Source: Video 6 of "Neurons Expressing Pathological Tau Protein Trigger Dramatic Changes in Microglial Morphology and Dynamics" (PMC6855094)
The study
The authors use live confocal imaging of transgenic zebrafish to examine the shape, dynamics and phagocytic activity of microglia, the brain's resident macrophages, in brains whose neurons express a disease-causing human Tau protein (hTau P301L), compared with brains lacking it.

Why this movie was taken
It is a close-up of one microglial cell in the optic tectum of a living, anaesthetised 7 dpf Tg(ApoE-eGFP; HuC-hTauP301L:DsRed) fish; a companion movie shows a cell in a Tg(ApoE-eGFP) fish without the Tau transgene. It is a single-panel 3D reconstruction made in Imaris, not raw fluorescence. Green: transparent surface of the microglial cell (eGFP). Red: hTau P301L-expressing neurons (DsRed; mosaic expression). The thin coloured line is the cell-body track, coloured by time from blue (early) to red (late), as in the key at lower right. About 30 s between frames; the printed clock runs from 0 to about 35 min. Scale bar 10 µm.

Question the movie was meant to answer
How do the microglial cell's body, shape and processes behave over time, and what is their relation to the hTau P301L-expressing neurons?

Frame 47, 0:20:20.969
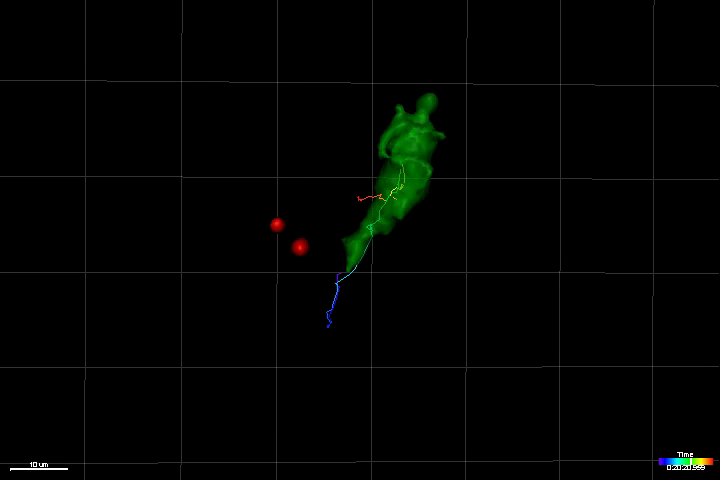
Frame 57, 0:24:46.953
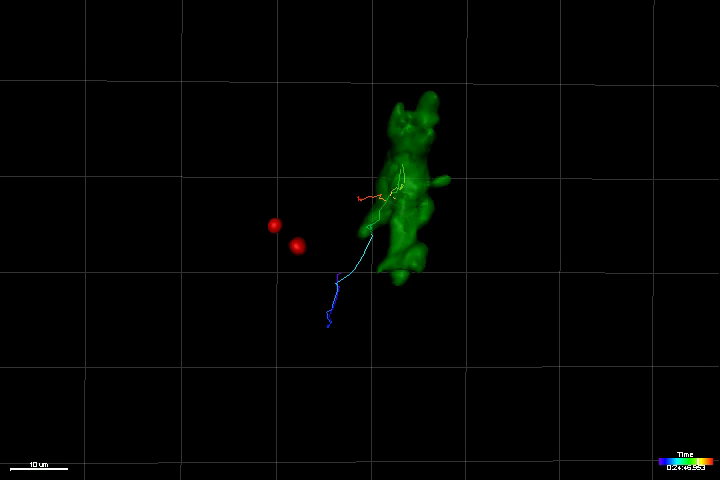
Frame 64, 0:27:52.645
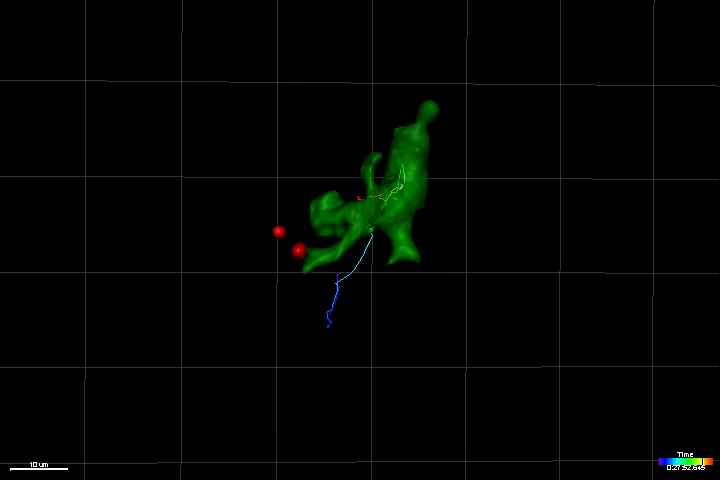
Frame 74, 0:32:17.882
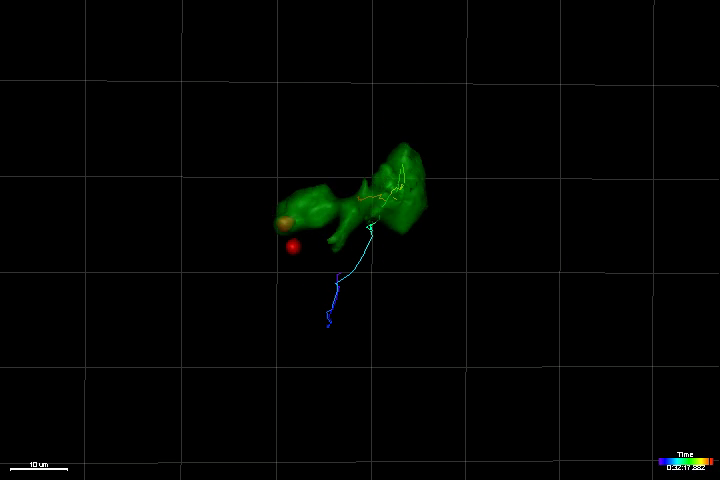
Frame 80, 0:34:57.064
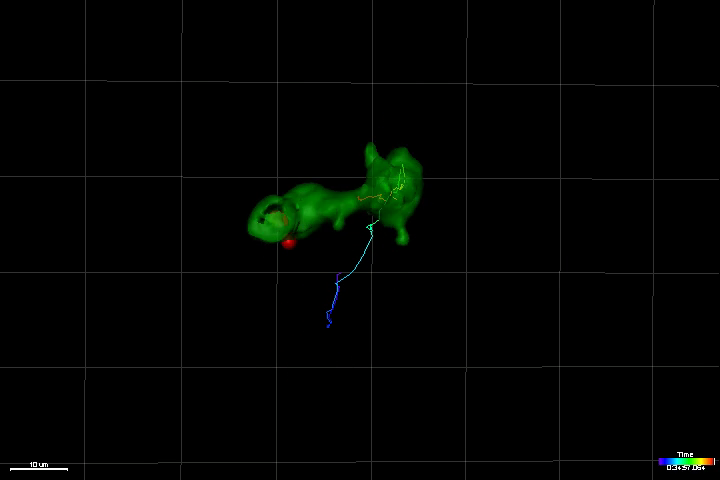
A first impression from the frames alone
The arm builds a large ring whose centre lies beyond the labelled neuron, so its main target may be unlabelled. Seen: within one interval the arm tip gains a thick ring about 8 by 10 µm. The DsRed neuron sits at its arm-side inner margin, near the junction of ring and arm, not at the ring's centre. By the last frame the ring is rounder, about 8 µm, and its opening is crossed by a thin, perforated sheet with neuron fragments showing through. Known: phagocytic cups usually close around their target. Inference: the cell may have reached past the labelled neuron to enclose an unlabelled corpse or a larger soma of which the sphere is only the bright part. It could also be a macropinocytic ruffle, or a pre-existing cup that crossed the rendering threshold. The sheet could be a closing lid or the floor of the cup.

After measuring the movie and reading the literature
Microglial arm tip forms a cup-like ring
In the last two and a half minutes of the one cell filmed, a brain immune cell that already partly covered a small red nerve-cell spot forms an 8–10 µm ring at the tip of its arm, off-centre from that spot; it looks like the ordinary engulfing cups of these cells, but what it encloses cannot be told.

What cannot be tested comes first: the movie is a rendered surface from one view, without raw planes, a corpse marker or any label for other cells. What the ring encloses is therefore untested, and this is one event in one cell.

The ring itself is real as rendered. A microglial arm resting on the farther red sphere has no ring in frames 73-74 and has one in all six frames 75-80. It is about 10 by 7 µm at first and about 8 µm later. It appears within one interval, but this cell made larger advances in eight of 78 intervals.

The off-centre claim also holds: the red patch is 2.7-3.0 µm from the ring's centre, on the arm side, in frames 75-78. Whether this lessens is unclear. In frame 79 red extends about 1 µm farther into the ring, outside the sphere's earlier outline. But most red is hidden by frame 80, and the distance from the ring centre to the sphere's earlier site does not change beyond fitting uncertainty. The dark opening grows from 1.0 to 1.8 µm2 in the last two frames, so closure is not shown.

The ring is not first contact. Green covered the sphere from frame 67, about 3.5 minutes before. The nearer sphere was covered in frames 17-24 and then released: covering is not eating.

The best reading, about even odds, is a branch-tip phagocytic cup that includes the labelled cell, the sphere being only its bright part or one of two targets. A mainly unlabelled target remains possible at about one in four. DsRed is mosaic, and two of five other movies, both raw and from the Tau line, contain green rings without red filling. None of the five shows the sequence itself. An empty ruffle, aborted cup or threshold effect is also open.

The paper's figure of this movie ends with an arm and no ring, and its legend speaks of mobility only. Figures 1, 3, 4 and Supplementary Figure 2 do not discuss such rings. The nearest study opened, PMC9674339, already describes branch-tip cups in zebrafish microglia, about 40% of them aborted, visible from the microglial membrane alone. In mouse cord, PMC7250868 describes frequent cups beside labelled neurons.

What is left as new is small: one sequence in which an arm that covered a labelled spot then made a larger, off-centre ring at the same tip. Raw stacks of frames 64-80 would decide it. No role of Tau can be drawn.

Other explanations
1. Mainly a separate unlabelled target beside the red cell (the reader's reading), 27%. For: persistent offset in f75-78; no robust shrinkage; mosaic DsRed; raw rings without red filling in 2 of 5 movies (Video 3 ring centre red 9-20 against about 20-25 around it; Video 7 red at most 13). Against: red extends inward in f79; no direct sign of a second body.
2. Empty cup, circular ruffle, macropinocytic or aborted attempt, 15%. For: the same cell makes curled lobes with no red nearby (f55, f79); about 40% of cups abort in published data; the hole is not closing. Against: it lasts at least 6 frames, about 2.2 min, at a contacted target.
3. Threshold/rendering effect, or another cell's process merged into the surface, 8%. For: surface only; dark seam between ring and arm. Against: persists, changes smoothly, step size within this cell's range.

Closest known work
Nearest: PMC9674339 (passages opened). Zebrafish brain microglia form phagocytic cups at tips of about 20 µm branches; about 10 attempts per hour, about 60% close, 40% abort; attempts are recognised from the microglial membrane alone. Same: organism, cell, branch-tip cup. Differs: annexin-labelled corpses, no Tau, nothing in the passages on an off-centre or second target.
PMC7250868 (passages opened): mouse spinal microglia, frequent transient cups near labelled axotomised motoneurons that seem to grab neuropil material; 15.0 per 30 min on the injured side against 3.1. Same: cups beside a labelled neuron, Imaris surfaces. Differs: mouse slice, injury.
PMC10820749 (passages opened): Müller glia cups around dying cells and transfer to microglia, zebrafish retina.
PMC4553390, PMC4073275: abstracts only.
Left as new: only the single sequence here, a covered labelled spot followed by a larger off-centre ring at the same arm tip.

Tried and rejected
Duplicate or spliced frame: rejected for f60-80; every pair differs (0.33-1.00).
Exceptional jump: rejected; ninth of 78.
Clear migration of the ring over the red spot (my first reading): withdrawn as a firm claim; distance to the fixed f76 site overlaps between f75 and f80 across fitted arcs, though red does extend 1 µm left.
Pure occlusion of an unmoved sphere: not sufficient alone, since red appears outside the f76 disc.
Hole detection as a ring counter: it missed f75-77, where green lies behind the opening, and returned grid and colour-key artefacts; not used for counting.
Ellipse fits at f79-80: rejected.
Ring in Video 5: bulb only by eye, no formal detector.

